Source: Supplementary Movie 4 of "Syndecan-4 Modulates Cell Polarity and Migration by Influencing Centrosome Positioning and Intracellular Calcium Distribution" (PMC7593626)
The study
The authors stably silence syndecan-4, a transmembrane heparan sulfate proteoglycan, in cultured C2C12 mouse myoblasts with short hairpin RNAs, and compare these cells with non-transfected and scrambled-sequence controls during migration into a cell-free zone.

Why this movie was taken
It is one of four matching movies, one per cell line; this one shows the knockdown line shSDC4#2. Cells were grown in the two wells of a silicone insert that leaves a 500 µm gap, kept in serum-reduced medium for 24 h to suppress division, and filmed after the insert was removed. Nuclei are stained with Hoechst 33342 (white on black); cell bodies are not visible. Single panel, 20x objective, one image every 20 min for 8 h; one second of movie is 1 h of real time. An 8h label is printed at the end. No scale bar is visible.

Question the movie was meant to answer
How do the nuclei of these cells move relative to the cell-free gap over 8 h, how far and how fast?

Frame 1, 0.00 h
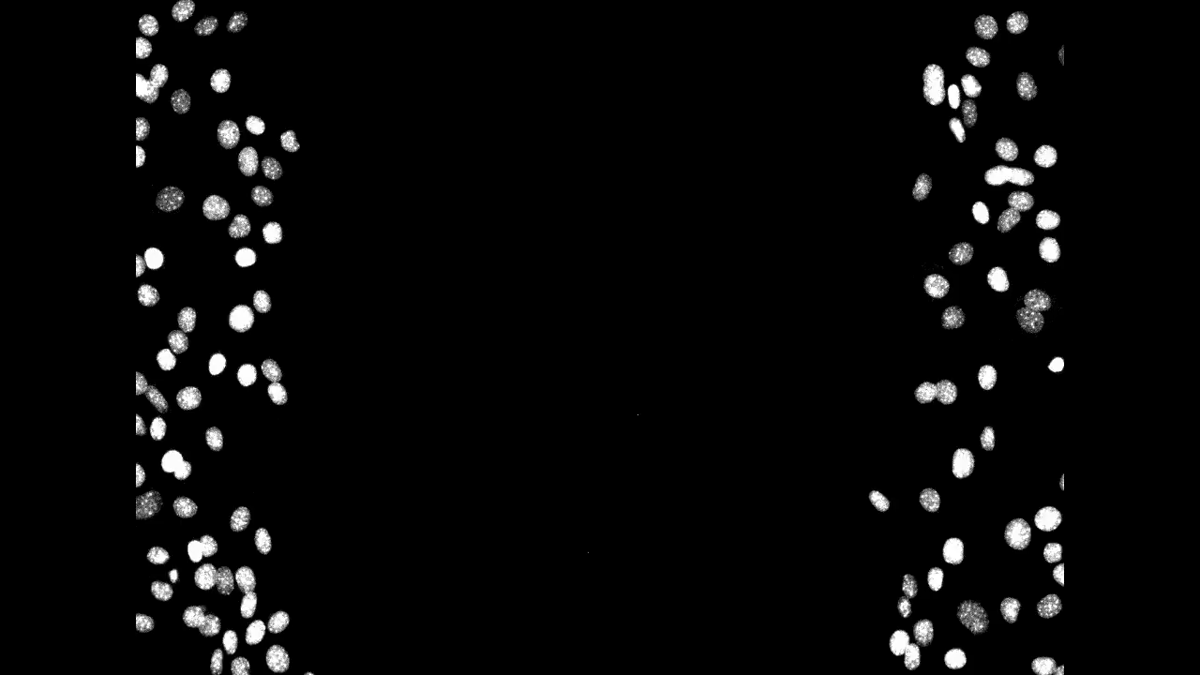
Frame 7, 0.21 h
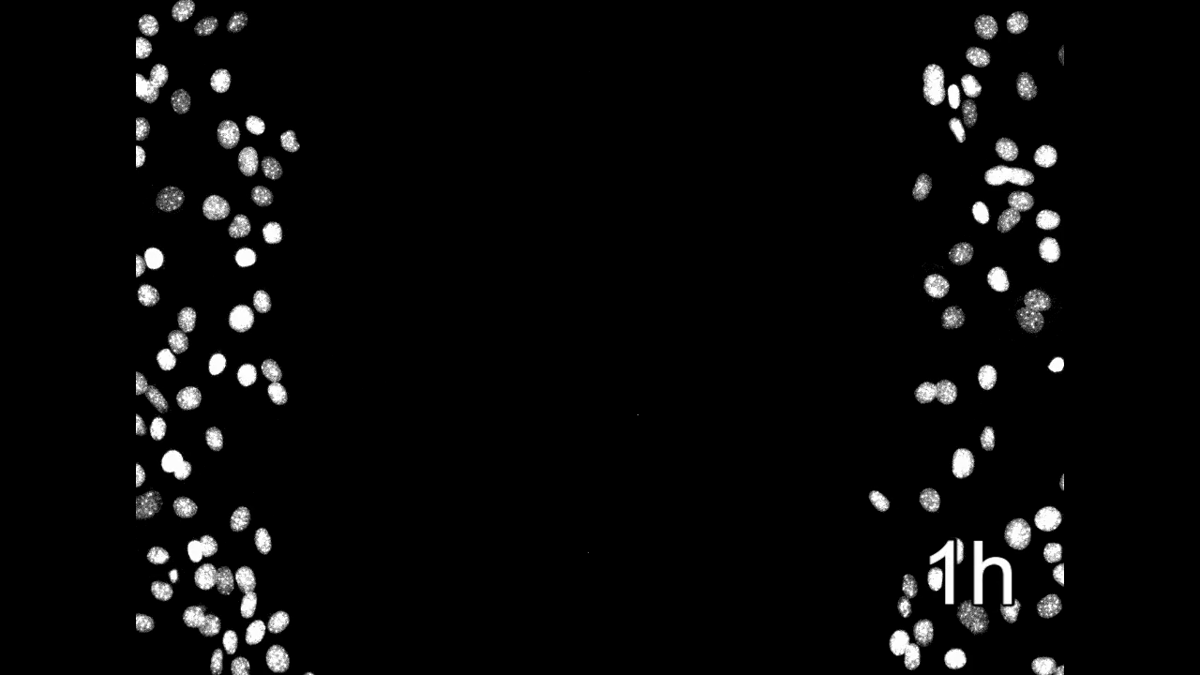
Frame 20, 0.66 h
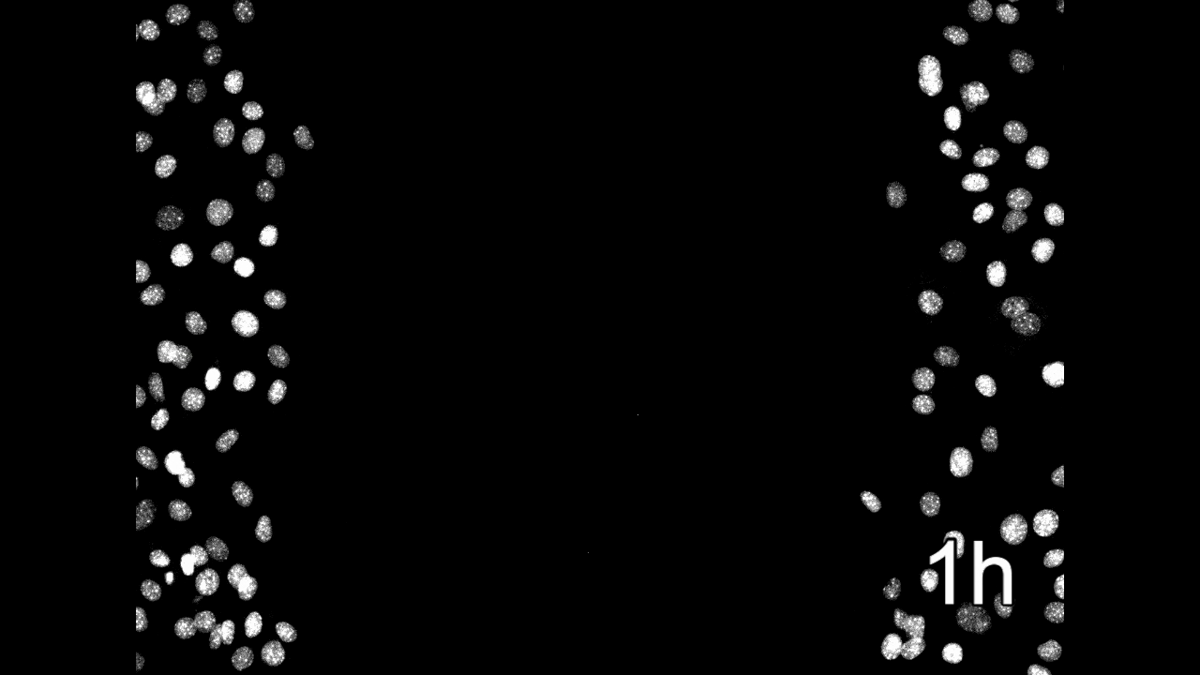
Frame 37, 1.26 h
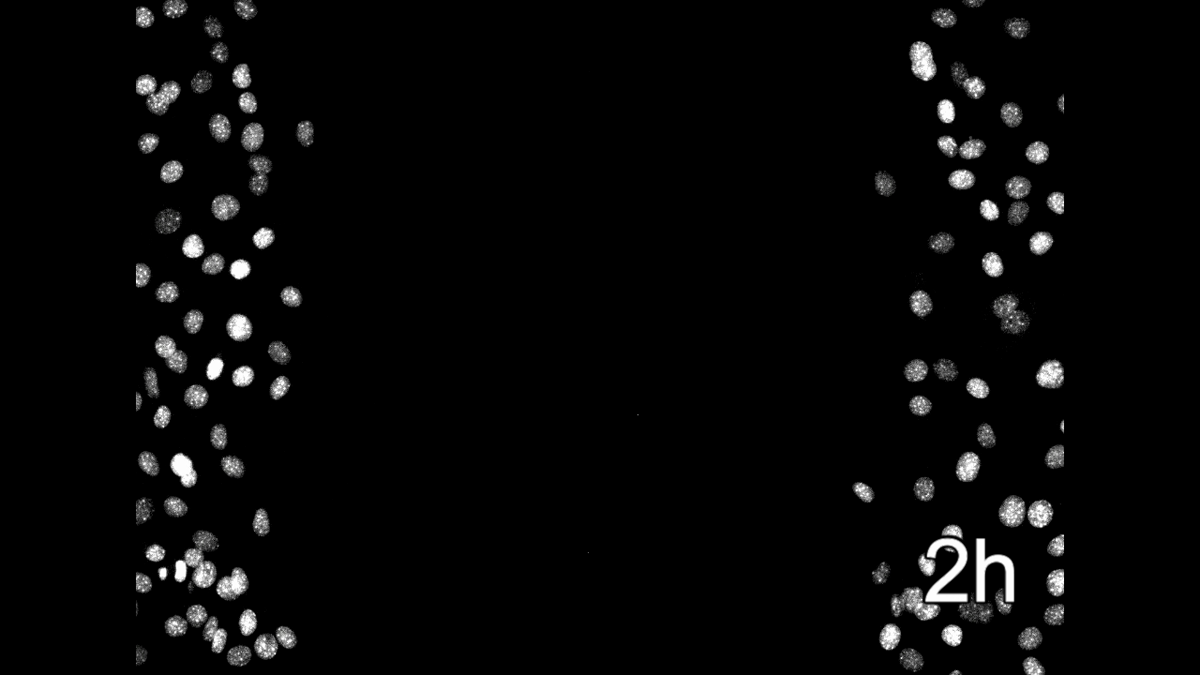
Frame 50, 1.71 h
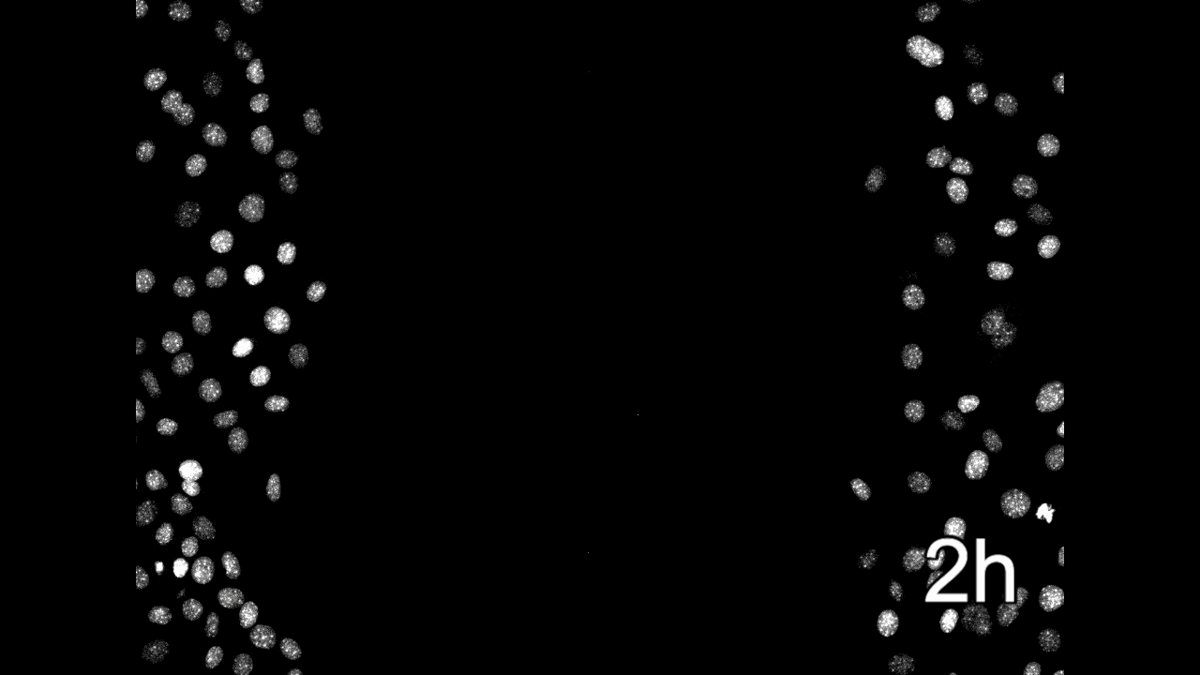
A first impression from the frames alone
An unequal pair of nuclei travels from the bank interior to the front as a long-lived tandem. Seen: the large and small nuclei touch or overlap at 0 h, change little until about 2 h, separate slightly near 3.2-3.6 h, touch again by 3.8 h, and are still paired at 8 h. Judged from the contact sheets and scaled to the 500 µm gap, the pair moves gapward about as far as the eventual left leader (roughly 160 µm), much further than the average nucleus. Once it moves persistently, the smaller nucleus usually lies on the rear or side of the larger one. Most other contacts in this movie dissolve within a few exposures. Inference: this could be an adhesive leader-follower couple, one binucleate cell with a loosely held second nucleus, or a pair preparing to fuse. If directionality is impaired by syndecan-4 silencing, partnership may restore persistence for a few cells. The brief separation argues against one rigid nucleus but does not exclude a binucleate cell.

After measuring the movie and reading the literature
Unequal touching nuclei travel together to gap edge
In one film of cultured muscle precursor cells, one large and one small nucleus stay together from start to end, parting briefly while a third nucleus passes between them, and the large one travels farther and straighter than the other 44 nuclei followed throughout, but a nuclear stain cannot say whether they are one two-nucleus cell or two attached cells.

Whether the two nuclei share one cell could not be tested: cell bodies are invisible, and the only proxy, a haze around both nuclei, was absent here. What follows concerns one pair in one movie.

The observation holds. With one image per true exposure, disc fits keep the centres 12-20 px apart in 22 of 24 exposures. In two exposures, at about 3.0-3.3 h, they part to 25-27 px, leaving 5-6 µm between edges, then overlap again. The small partner is not swapped: both nuclei are then the brightest of about 60, and the only other nearby nucleus is dim. That dim nucleus lies below the pair before, between them during and above them after the parting.

The large nucleus nets 171 µm with straightness 0.87, first of 45 fully tracked nuclei on both counts; medians are 77 µm and 0.58. The small one nets 156 µm but is only about sixth in straightness. Most of the advance comes after 2.7 h. The small nucleus is then on the rear half in 14 of 15 steps, but clearly behind in only 8-9. Figure 1 of the paper puts this speed in the sparse fast tail for this line.

Lasting pairs are rare: 2 of 13 trackable touching pairs here and 4 of 102 over four movies stay close for 80% of exposures. A right-bank pair with shared haze and a giant pair in Video_3 look binucleate, and the giant pair also parts and rejoins. This tips me slightly to one shared cell, 48% against 45% for two adherent cells. Evidence against it: unequal size, a visible gap, no haze and diverging brightness. The pair's step correlation (0.81; neighbour median 0.42) shows co-travel, but falls to about 0.6 after removing mean motion, near the 0.5 of a pair that later separated, so it does not decide.

That partnership restores persistence is not supported. The pair was chosen for being extreme, other tracks reach straightness 0.84 and about 151 µm, and other lasting pairs travel ordinary distances. No link to syndecan-4 was tested, and control movies had too few trackable pairs.

The passages read in the source paper do not mention such pairs; nuclei were tracked as individual cells. The nearest paper opened reports more fusion of these lines under differentiation. What remains new is a description of one pair. A membrane marker would settle it.

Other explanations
1. Two adhering cells (sisters or unrelated; includes a pair preparing to fuse). About 45%. For: unequal size and diverging brightness, 5-6 µm gap, no shared haze, small nucleus mostly behind or beside after 2.7 h. Against: a third nucleus crossed without ending the association, though cells may crawl over one another. Not testable with nuclei alone.

2. Chance neighbours on a shared flow. About 5%. For: neighbours also move together somewhat (median 0.42), and 2 of 13 lasting pairs is few but not none. Against: within 27 px in 24 of 24 exposures over 171 µm of travel.

3. Small partner replaced during the separation. About 2%. Against: brightness rank and position continuity.

4. Partnership restores persistence after syndecan-4 loss. Not supported: one pair, chosen for being extreme. Against: other nuclei reach straightness 0.79-0.84 and net about 151 µm; the small partner is only about sixth in straightness; the right-bank pair nets 121 px (about 88 µm), the two tracked Video_3 pairs 47 and 96 px, and the giant pair travels little by eye. No test against matched single nuclei in the four lines was possible.

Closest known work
Nearest opened: PMC8818642 (opened by keyword). Same shSDC4 C2C12 lines differentiate and fuse more, scored in myotubes after 5 days of differentiation. Same cells, and it makes extra nuclei per cell plausible; it does not follow a migrating pair in the passages read.

PMC7037462 (opened by keyword): silencing lowers persistence in random migration. Same lines; no pair analysis in the passages returned.

PMC8700272 (search opening only): cohesive leader-trailer pairs of Ciona heart progenitors, with directionality from pairing. Same idea as the adhesive reading; different animal.

PMC2669054 (search opening only): live video of multinucleation and acytokinetic division in tumour cells. A known source of lasting paired nuclei.

PMC11755469 (search opening only): neighbouring cells can be mistaken for a binucleate cell with DAPI alone, the limit here.

Left as new: only a description of one unequal pair that parts, rejoins and reaches the front.

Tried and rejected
Partner swap: rejected by brightness rank and position. Stage drift as cause of travel: rejected; common-mode drift sums to 3 px in x and -1 px in y. Repeated frames: one image per exposure used. DNA content from Hoechst: not used, since 83% of large-nucleus pixels saturate at 0 h and late dim nuclei are clipped. Shared haze: negative for this pair, positive for the right-bank pair. Step correlation as a test of one cell versus two: rejected, it does not discriminate. Paired versus single persistence in four lines: too few lasting pairs, and the right-bank pair's tracks were incomplete in a check. Video_3 has 19 exposures rather than 24, so per-exposure rates were not compared.

